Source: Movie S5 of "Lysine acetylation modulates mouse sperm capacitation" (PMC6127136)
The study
The authors take sperm from the cauda epididymis of C57BL/6 mice and test whether lysine acetylation of sperm proteins, raised with deacetylase inhibitors, plays a part in capacitation, the process by which sperm become able to fertilize.

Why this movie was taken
It is the capacitating-medium recording in a set of five single-cell calcium movies; the others use vehicle or deacetylase inhibitors, with or without blockers. Non-capacitated sperm are loaded with the calcium dye Fluo3-AM and held on laminin-coated coverslips. It is a single confocal view in false colour, blue for the lowest and red for the highest intracellular calcium. Capacitating medium (label "+ HCO3 / BSA") is added about a minute after recording starts, and the calcium ionophore A23187 (label "+ IONO", 20 µM) near the end as a vitality control. Acquisition was at 3 frames per second; the printed clock runs from 0 to 541 s. No scale bar is seen in the first and last frames.

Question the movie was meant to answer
Does the calcium signal in individual sperm change after capacitating medium is added, and how does any change compare with the response to the ionophore?

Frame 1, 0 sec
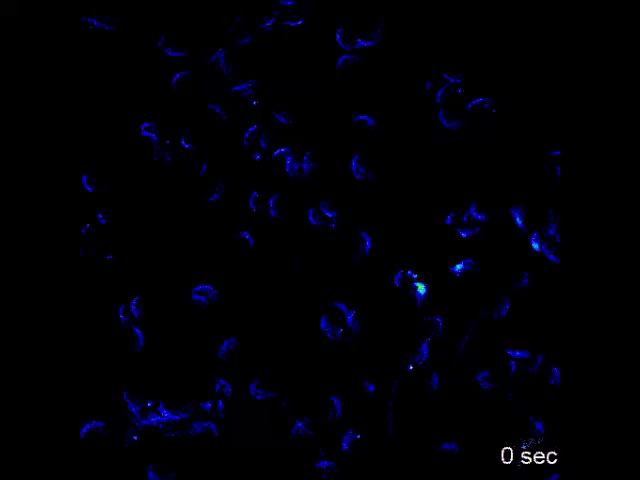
These are mouse sperm taken from the cauda epididymis, mature but not yet capacitated, and stuck to laminin so that each cell can be followed. Each has a hooked head, capped by the acrosome, and a long flagellum driven from the midpiece. At rest, calcium pumps and exchangers keep cytosolic calcium low. In earlier work, bicarbonate activates soluble adenylyl cyclase and so PKA, while albumin draws cholesterol from the membrane; rising internal pH and PKA activity favour calcium entry through CatSper, the flagellar channel. The medium added at about one minute tests whether that calcium rise appears in single cells. A23187 later carries calcium in regardless of those channels, showing what a loaded, intact cell can report.

Now the population is at rest: nearly all cells give Fluo3 signal near the bottom of the scale, mostly as short crescents that fit sickle-shaped heads, with flagella barely detectable. A few neighbouring cells already stand out, one reaching mid-scale. They may have leaky membranes or have raised calcium spontaneously, but Fluo3 brightness also depends on dye loading and focus, so each cell should be judged against its own baseline.

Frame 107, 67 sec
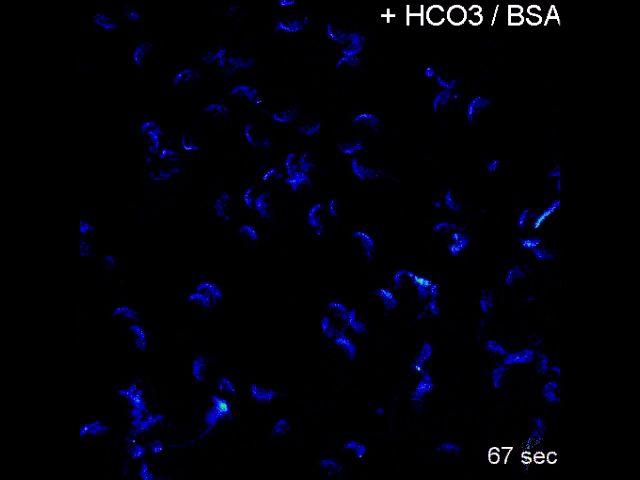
The sperm have only just met bicarbonate and albumin, and calcium stays near its resting level in most cells: at 67 s, about 12 s after the label appeared at 54 s, Fluo3 signal in the heads matches the pre-stimulus level. In other work on mouse sperm, albumin alone raised head calcium within 20 s in nearly all cells, starting in the principal piece and reaching the head two to three seconds later (PMC2775032). So the medium may still be mixing in, or the cells may be on the verge of responding.

Many heads pivoted or shifted both before and after the addition, so their flagella are probably beating and the laminin hold is loose. Brightness also varied before the stimulus: one bright cell dimmed within about 20 s, while another, its flagellum briefly bright, appeared by 10 s and stayed raised. Neither can be a response to the medium. The initially mid-scale cell remains bright, which favours a sustained high calcium level or heavy loading over a brief spike. A bright, straight, flagellum-like segment at 67 s could be an early tail signal or a cell turning into focus.

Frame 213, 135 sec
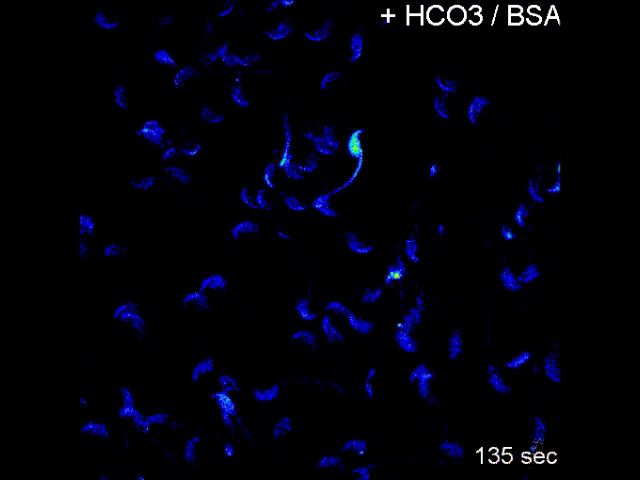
Calcium has probably begun a small rise in many sperm, while a few show much stronger signals. Between 67 and 90 s, crescents fill out into fuller heads: the area giving detectable Fluo3 signal grows by over a third, and heads that hold their place reach about a quarter above their own pre-stimulus level. The gain then levels off to 135 s. Its timing, 15 to 35 s after the label, fits albumin-evoked entry through CatSper (PMC2775032), but adding fluid could also shift focus or stimulate the cells mechanically.

Stronger events stay isolated. At 85 s one flagellum abruptly shows a bright, straight stretch a few head-lengths long, about right for a midpiece; it lasts beyond 120 s and has shortened and dimmed by 135 s. By 135 s a head and its curved flagellum light up together where a dim sperm had been at 132 s. Both onsets take under about two seconds, so a bright cell swinging into focus is as likely as fast calcium entry.

The flagellar segment seen at 67 s persists to about 90 s, so it was no momentary flicker. The mid-scale cell climbed by 91 s and stayed high. CatSper lies in the principal piece, but these frames do not show the order in which compartments filled.

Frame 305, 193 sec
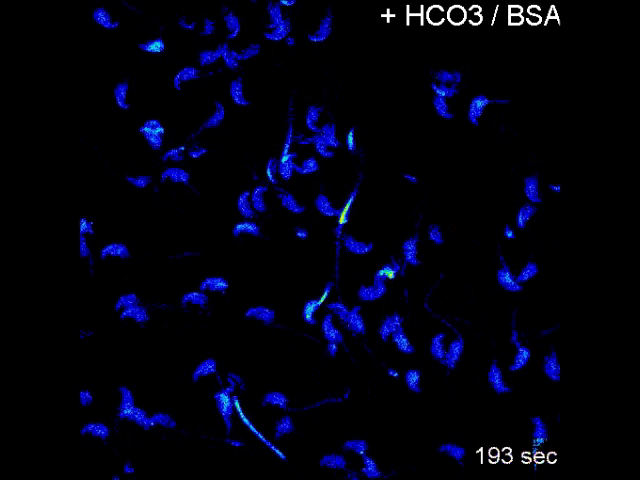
Calcium is now rising across most of the capacitating sperm, with a few stronger single-cell responses on top. From about 140 s the Fluo3 signal climbs steadily: by 193 s roughly seven in ten heads exceed the level that nine in ten stayed below before the stimulus, the typical head is about 40% brighter, and more tails are detectable. A climb over tens of seconds suits slow upstream steps, such as rising internal pH and PKA activity, progressively opening CatSper. A slow focus drift could contribute.

In the central group, a sperm near baseline at 145 s has a bright head by 149 s while its flagellum is still faint. By 160 s its proximal flagellum, probably midpiece, is bright too, and the head fades through 193 s. That looks like a transient: fast entry or release, then slower clearance by pumps, exchangers and perhaps midpiece mitochondria. The visible order is head before midpiece, though this cell also pivots, so focus could distort it.

The sperm that lit up by 135 s keeps a bright flagellar stretch, so its signal was no passing flash. Another midpiece-length segment brightens between 164 and 173 s and persists.

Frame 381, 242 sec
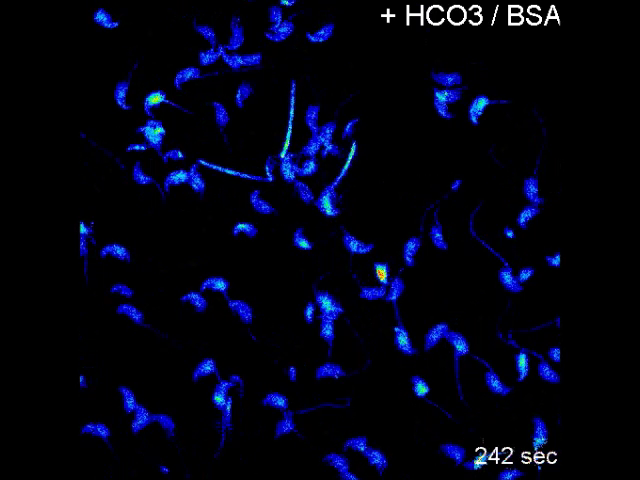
Calcium keeps rising across the population: by 242 s nearly all resolved heads, about 95%, exceed the level that nine in ten stayed below before the stimulus, and the typical head is about 60% brighter than at rest. A gain that has grown for about 100 s argues against a brief focus shift. It remains modest on the Fluo3 scale, where most heads still sit low, and its size differs between cells, probably with cholesterol loss, internal pH and CatSper opening.

The central cell that was already mid-scale before the medium dims at 218 s, then reaches near the top of the scale by about 227 s and stays there at 242 s. Because it was abnormal from the start, a damaged membrane or heavy loading is at least as likely as a capacitation response, and a changed head orientation may add to its signal.

A flagellum, bright over roughly a midpiece length, strengthens between 214 and 227 s and persists. Elsewhere a long-bright midpiece fades by 234 s and a similar one appears close by at 237 to 242 s, while another tail had dimmed by 218 s; beating and pivoting could explain these.

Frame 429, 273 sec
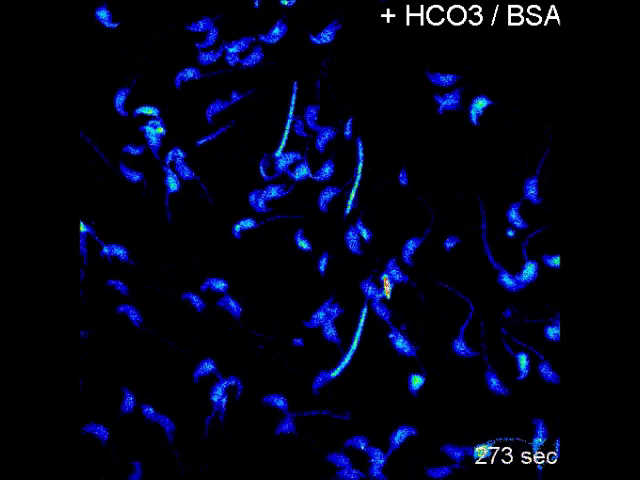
Calcium is now rising in midpieces whose own heads barely change. A sperm below the central cluster had only a faint tail at 242 s; by 247 s a midpiece-length stretch next to its head is visible, and it brightens by about 258 s and holds through 273 s while the head stays low on the scale. That gradual rise and plateau favours sustained calcium elevation, probably from CatSper entry spreading forward, perhaps with mitochondrial uptake. However, the stretch also lies unusually still, so a midpiece settling into the focal plane could contribute. A neighbouring midpiece brightens at one end by 247 s and eases by 273 s, while one farther away fades.

The central cell has now stayed at the top of the Fluo3 scale for over 45 s, arguing against a brief spike. Its outline narrows at 268 s as the signal saturates, so an edge-on turn probably adds brightness; damage remains possible. Most other heads stop brightening: they level off by about 260 s roughly 60% above their resting signal. Entry and clearance have probably come into balance at this new level, and what still separates cells is mainly the midpiece.

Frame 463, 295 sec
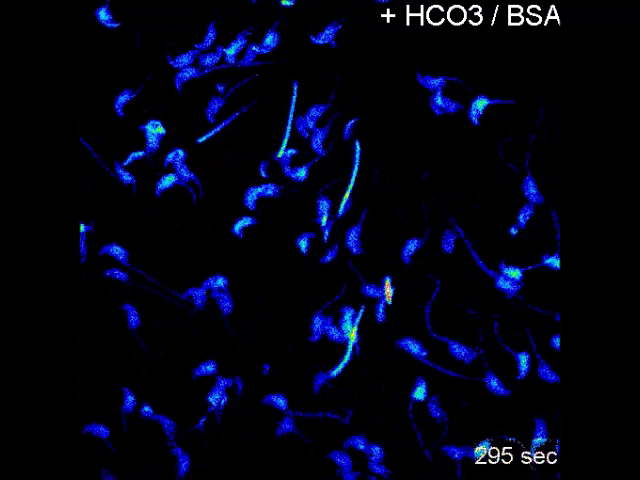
Calcium is being held high in a few sperm, above a population plateau that no longer climbs. The midpieces below and above the central cluster stay bright throughout, and the central cell remains at the top of the Fluo3 scale, now for over 65 s. Such plateaus need continuing entry or weakened clearance, and in the saturated cell membrane damage is still possible. Another midpiece behaves differently: it brightens along much of its length by 277 to 281 s and then eases by 295 s, perhaps a small calcium fluctuation or a slight tilt.

The hot spot on the lower midpiece from 284 s is probably not local calcium release, because another sperm's head has moved across it and their signals add.

These bright midpieces barely bend while dim neighbours swing and pivot. Very high calcium can stop mouse sperm moving, as A23187 does in other work (PMC5024339), but a still flagellum also stays in focus better. Most heads hold the modest gain reached by about 260 s, so the general rise has neither grown nor reversed, and strong signals remain confined to a minority.

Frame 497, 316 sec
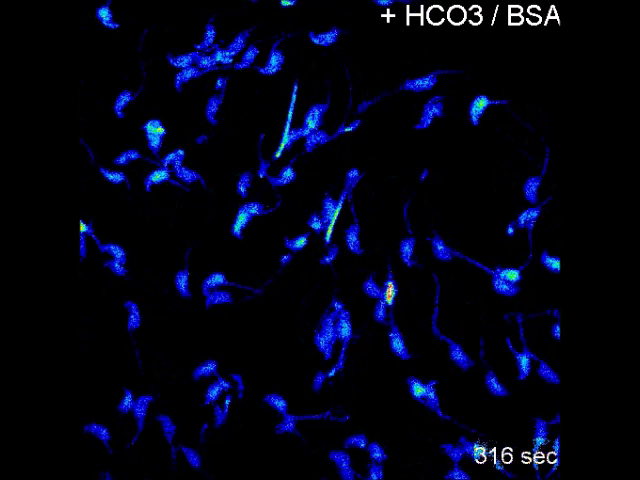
The sperm seem to have largely stable calcium over these 20 s; what changes is mainly which flagella lie in the focal plane. The midpiece below the central cluster is bright at 301 s, reduced to a short piece at 306 s, long again at 309 s and nearly gone by 316 s. The one above the cluster disappears between 298 and 306 s while a separate midpiece beside it becomes prominent, and a third is lost within about 4 s after 312 s. Repeated loss and recovery suits a bending or pivoting flagellum better than calcium clearance.

This weakens the earlier suggestion that high calcium had stopped these tails. Still, other flagella are in focus and stay dim, so the bright midpieces probably do hold more calcium or more dye.

The lower hot spot is gone by 301 s as the crossing head moves off, supporting overlap. The central cell has been near the top of the scale for almost 90 s, so entry or damage persists there, while most heads show no further rise.

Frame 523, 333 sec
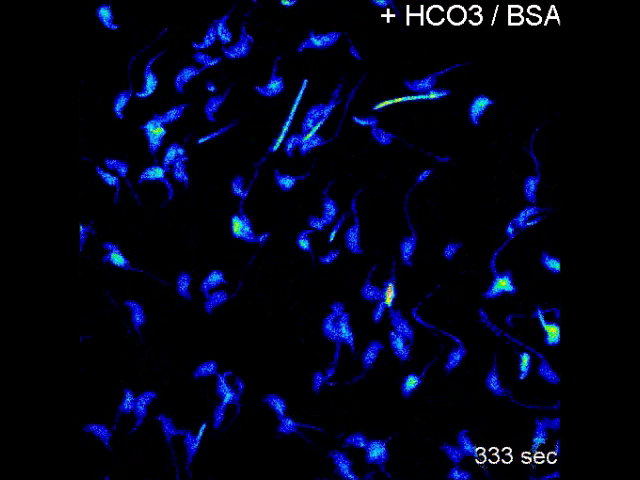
Calcium stays high in a minority of sperm, and most of the fast changes in their tails still look like movement. A midpiece near the upper right shows one end at 321 s, vanishes by 325 s, shows its other end at 326 s, is mostly lost again by 330 s and is bright along its whole length at 333 s. Clearance and refilling would hardly alternate ends this way; a tilting, beating tail would. The midpiece in the central cluster also vanishes and returns within seconds. By contrast, the long midpiece above it holds its signal and stays near the same place for all 17 s, consistent with sustained calcium elevation.

Two other cells are less clear. On the far right, a faintly visible tail nears the top of the scale beside its head at 330 s, then is gone at 333 s as the cell pivots: a brief spike or a focus flash. A head at that edge brightens by 326 s and stays bright, a possible late responder, though it is also moving into view.

The saturated cell has now held for over 100 s, while most heads hold the modest gain they reached by about 260 s.

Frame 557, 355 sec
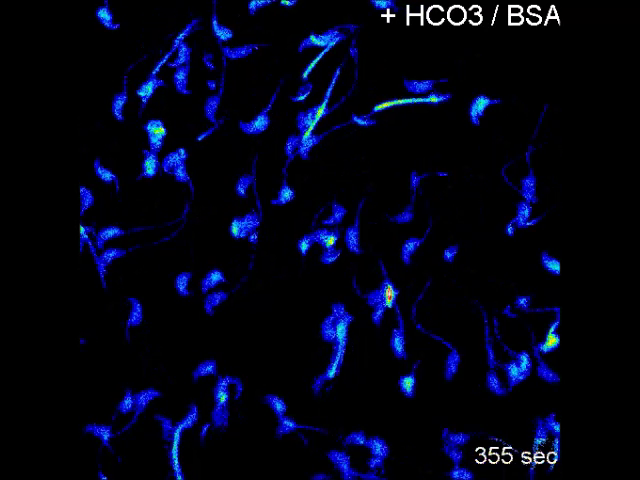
The population holds its raised calcium, and two more midpieces may now be joining the strong responders. In the upper left, a sperm whose tail was only a thin trace at 333 s gains Fluo3 signal along a midpiece joined to its head by 337 s; it stays bright through 351 s and eases by 355 s while the cell shifts. In the lower left, a midpiece becomes bright between 341 and 344 s and holds. Calcium entering through CatSper and spreading forward could explain both, though a tail settling into focus could too.

The long midpiece above the central cluster slides, then tilts and shortens by 351 s, yet remains bright, so its calcium or dye is high without the tail being fixed. The upper-right midpiece now holds steady. In contrast, the one below the saturated cell fades at 351 s and returns by 355 s, probably movement.

The bright head at the right edge nears the top of the scale by 337 s and eases as it turns by 355 s. The saturated cell persists beyond 120 s; most heads stay at their modest plateau, low on the scale but above rest.

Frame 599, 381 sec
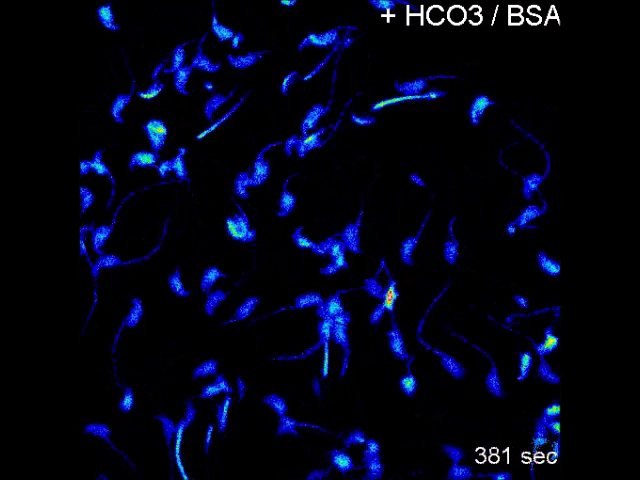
Most sperm seem to hold their calcium steady from 355 to 381 s, with bright midpieces persisting in a minority and no general rise. In the upper central group, a slanted midpiece drops out of view between 355 and 358 s. Below the saturated cell, a midpiece that is long and bright at 355 s shrinks to a spot by 359 to 361 s and is long again at 364 s, then straight through 381 s. Losses and returns this fast suit a tail tilting through focus better than pumps clearing calcium. The upper-right and lower-left midpieces stay bright, consistent with sustained entry through CatSper or slow clearance.

A midpiece in the upper left shows only one end until 367 s, then extends from 372 s and is bright along its length by 381 s. That could be calcium spreading along the tail, but a straight midpiece tipping into focus would look the same. Nearby, a head brightens by 372 s as it narrows to a crescent, so an edge-on turn probably contributes.

The saturated cell has now held for over 150 s, so sustained entry or membrane damage remains likely; most heads stay at their modest plateau.

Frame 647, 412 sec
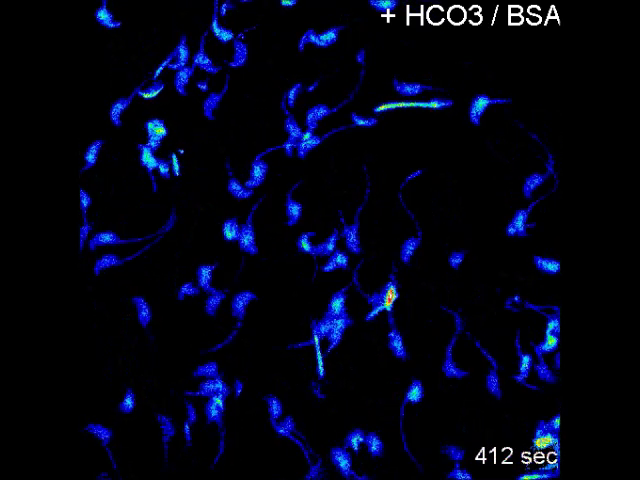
Most sperm hold calcium steady, and a minority of midpieces remain high as the bicarbonate and albumin exposure nears six minutes. The upper-right midpiece stays bright throughout. The one below the saturated cell is nearly lost at 389 s and again at 399 to 400 s, but each time it returns within about two seconds as bright as before, and it swings to a new angle by 409 to 412 s. Its calcium, or its dye load, is therefore high in a moving cell that passes in and out of focus. Sustained CatSper entry or slow clearance could explain this.

The upper-left midpiece that lengthened by 381 s is lost by 386 s, which favours tipping through focus over the calcium spread suggested earlier. The lower-left midpiece lasts to 404 s, shortens by 407 s and is nearly gone by 412 s, either a late decline or a tail leaving focus.

A bright tail-like segment at the lower-right edge appears by 392 s and persists, perhaps a late responder or a cell drifting in. A brief peak in a left-central head at 386 s probably reflects overlap, since two heads separate there later. The saturated cell has held for about 185 s, while most heads stay at their modest plateau.

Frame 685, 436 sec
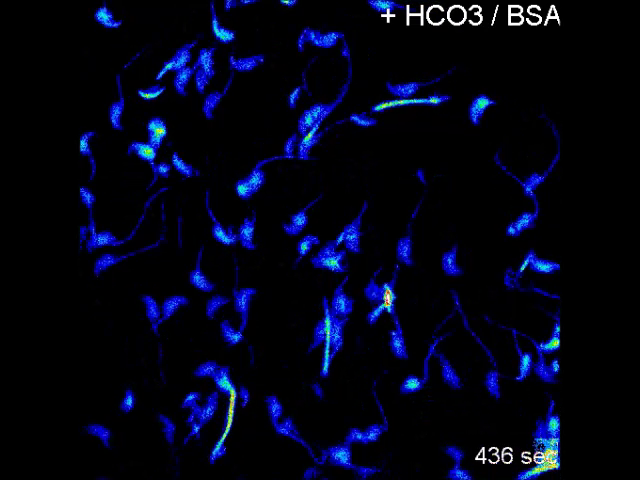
A midpiece in the lower-left group now carries one of the stronger calcium signals among the sperm. Between 412 and 415 s the head brightens and a sharply curved midpiece appears; the midpiece climbs toward the upper Fluo3 scale by 417 to 421 s and stays high through 436 s as it straightens, while the head eases. A signal that survives this bending suggests truly high calcium, perhaps from CatSper entry outpacing clearance, or heavy dye loading. This is a different sperm from the one whose midpiece was fading at 412 s: a remnant of that older midpiece still shows beside a neighbouring head at 414 s, and it does not recover while the new one brightens. So the older midpiece may have lost calcium or left focus, and the new one is a separate late responder or a bright cell turning into view.

The midpiece below the saturated cell vanishes by 421 s, returns faintly and is bright again by 436 s, again consistent with movement. The upper-right midpiece stays high throughout. The saturated cell has held for about 210 s, and most heads remain at their modest plateau.

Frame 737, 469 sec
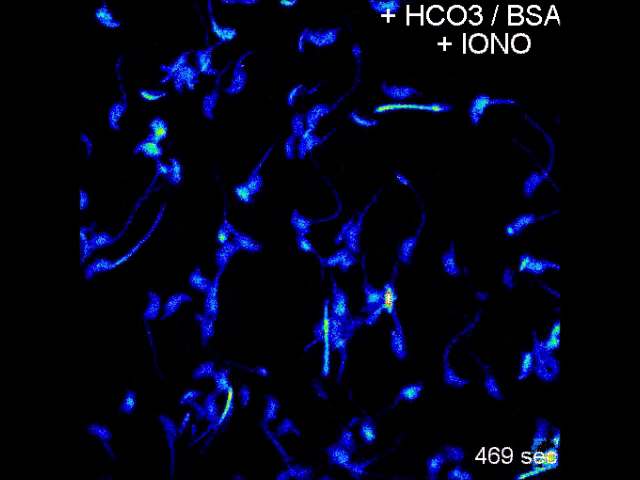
The sperm have just met A23187, but calcium has not yet risen across the population. The ionophore label appears at about 459 s, and at 469 s most heads still give Fluo3 signal near their earlier level. A23187 must mix through the medium, enter the membrane and then exchange calcium for protons; albumin in the medium might bind some of it, though nothing here shows that. Heads and tails also keep shifting, so no general arrest of movement is visible yet.

One left-side sperm shows a slightly brighter proximal flagellum at 469 s, perhaps an early ionophore effect or a tail settling into focus.

The existing responders behave as before. The slanted midpiece in the upper central group is bright along its length at 441 to 446 s, then shortens and is lost by 469 s, while the lower-left one shortens from 464 s; tilting probably explains both, since an ionophore should not lower calcium. The upper-right midpiece stays bright, and the saturated cell has held for about 240 s.

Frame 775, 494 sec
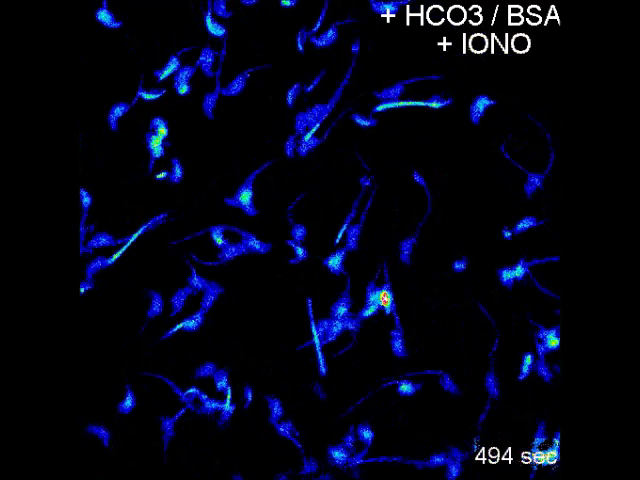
The ionophore has still not produced a general calcium rise roughly 35 to 40 s after its label appeared: most heads keep Fluo3 signal low on the scale at 494 s. A23187 may still be mixing in or bound to albumin, so this delay does not yet show that the cells cannot respond. Flagella continue to bend and sweep, so the arrest known from A23187 in other work is not apparent.

The left-side sperm noted at 469 s is brighter along its proximal flagellum by 473 s and remains raised, though its bright length varies. Early ionophore-driven entry is possible, but the flagellum also straightens into focus.

The central-cluster midpiece returns by 473 s and shortens again by 494 s, supporting tilt over clearance. The lower-left midpiece lengthens and peaks at 485 s, then is mostly lost by 494 s as neighbouring cells rearrange, again probably movement. The upper-right midpiece stays bright, and the saturated cell has held for over 260 s.

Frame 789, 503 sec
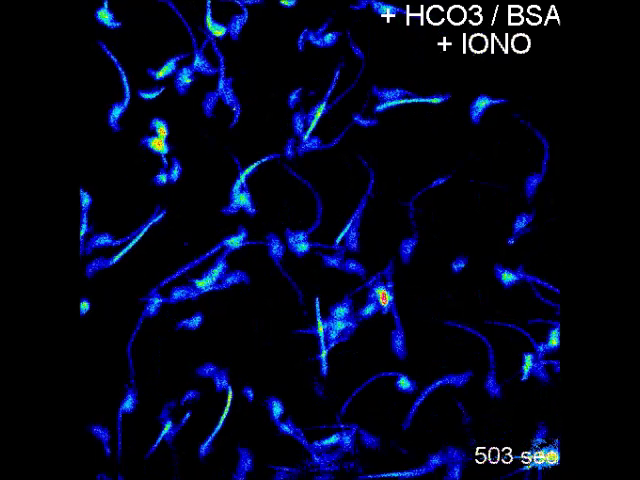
A23187 is beginning to load calcium into the sperm, about 40 s after its label appeared, with flagella showing the change more clearly than most heads: averaged over the field, Fluo3 signal rises by about a third from 494 to 503 s, while the typical head barely changes. Long, thin tails that were faint or undetectable at 494 s now give signal well beyond the head. In one upper-left sperm the tail appears by 497 s and strengthens steadily to 503 s; a left-central sperm gains a bright proximal flagellum by 501 s. A paired head signal in the upper left also climbs from mid-scale to near the top.

The ionophore needs no CatSper, so calcium can enter anywhere along the membrane, and thin tails may fill quickly. Tails flattening into focus could mimic this, although the upper-right midpiece stays equally sharp without brightening. Tails still sweep into wide curves, so they are not arrested.

The lower-left midpiece returns within about a second, confirming that its loss was movement. Many heads remain low on the scale, and the saturated cell persists.

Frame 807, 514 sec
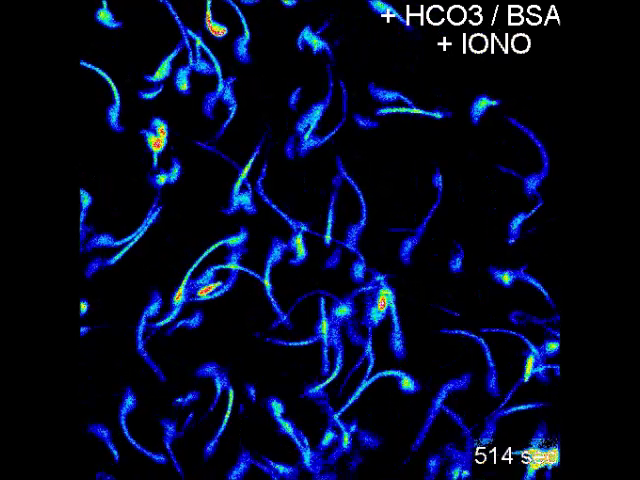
The ionophore is now raising calcium across the population, supporting the onset seen by 503 s: averaged over the field, Fluo3 signal has nearly doubled since 494 s. By 511 to 514 s flagella throughout the field light up, their brighter stretches mostly two to four head-lengths long, close to a midpiece, with thinner, fainter principal piece traceable beyond in some. Because they brighten in many orientations while sweeping, a shared tilt into focus is unlikely. A23187 probably carries calcium into each cell faster than pumps and exchangers can remove it.

Heads lag and differ. One at the upper edge climbs to the top of the scale by about 508 s and stays there with little change in pose, good evidence of real loading. A left-central head does the same, but narrows edge-on, which adds brightness. Most other heads remain below mid-scale. In other work another ionophore raised calcium in head, midpiece and principal piece together (PMC2775032), so the lag here may partly reflect dye distribution.

The rise after bicarbonate and albumin also reached most heads, but it took about two minutes and lit few flagella, so cells had room to report more calcium. Flagella still bend, so calcium has not yet stopped them.

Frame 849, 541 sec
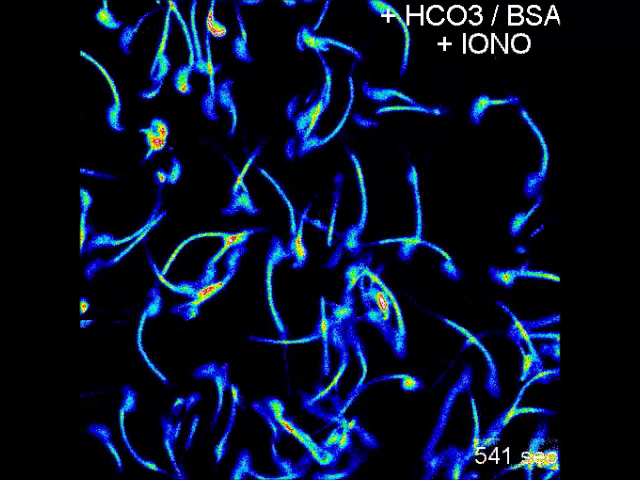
The ionophore is still loading calcium into the sperm as the recording ends, most clearly in midpieces: from 523 to 541 s, Fluo3 signal strengthens in many cells, including the arched midpiece beside the saturated cell. Heads change less, and many stay below mid-scale. The midpiece may hold more dye, and its mitochondria may take up calcium.

Movement now seems to wane. Several midpieces bend sharply at 514 to 518 s, then keep nearly the same gentle curves from about 528 s, and frame-to-frame change falls by about 40% from 515 to 540 s. This fits the loss of motility that A23187 causes in other work (PMC5024339). A few still shift, so arrest is incomplete, and stillness also helps midpieces stay in focus.

Capacitating medium was thus followed by a modest calcium gain in most heads, with strong signals in a minority, whereas the ionophore then more than doubled the field's signal within about 40 s of onset. In the companion vehicle recording the signal stayed flat until ionophore, which links the earlier gain to the medium, although with one recording of each and a possible focus drift.

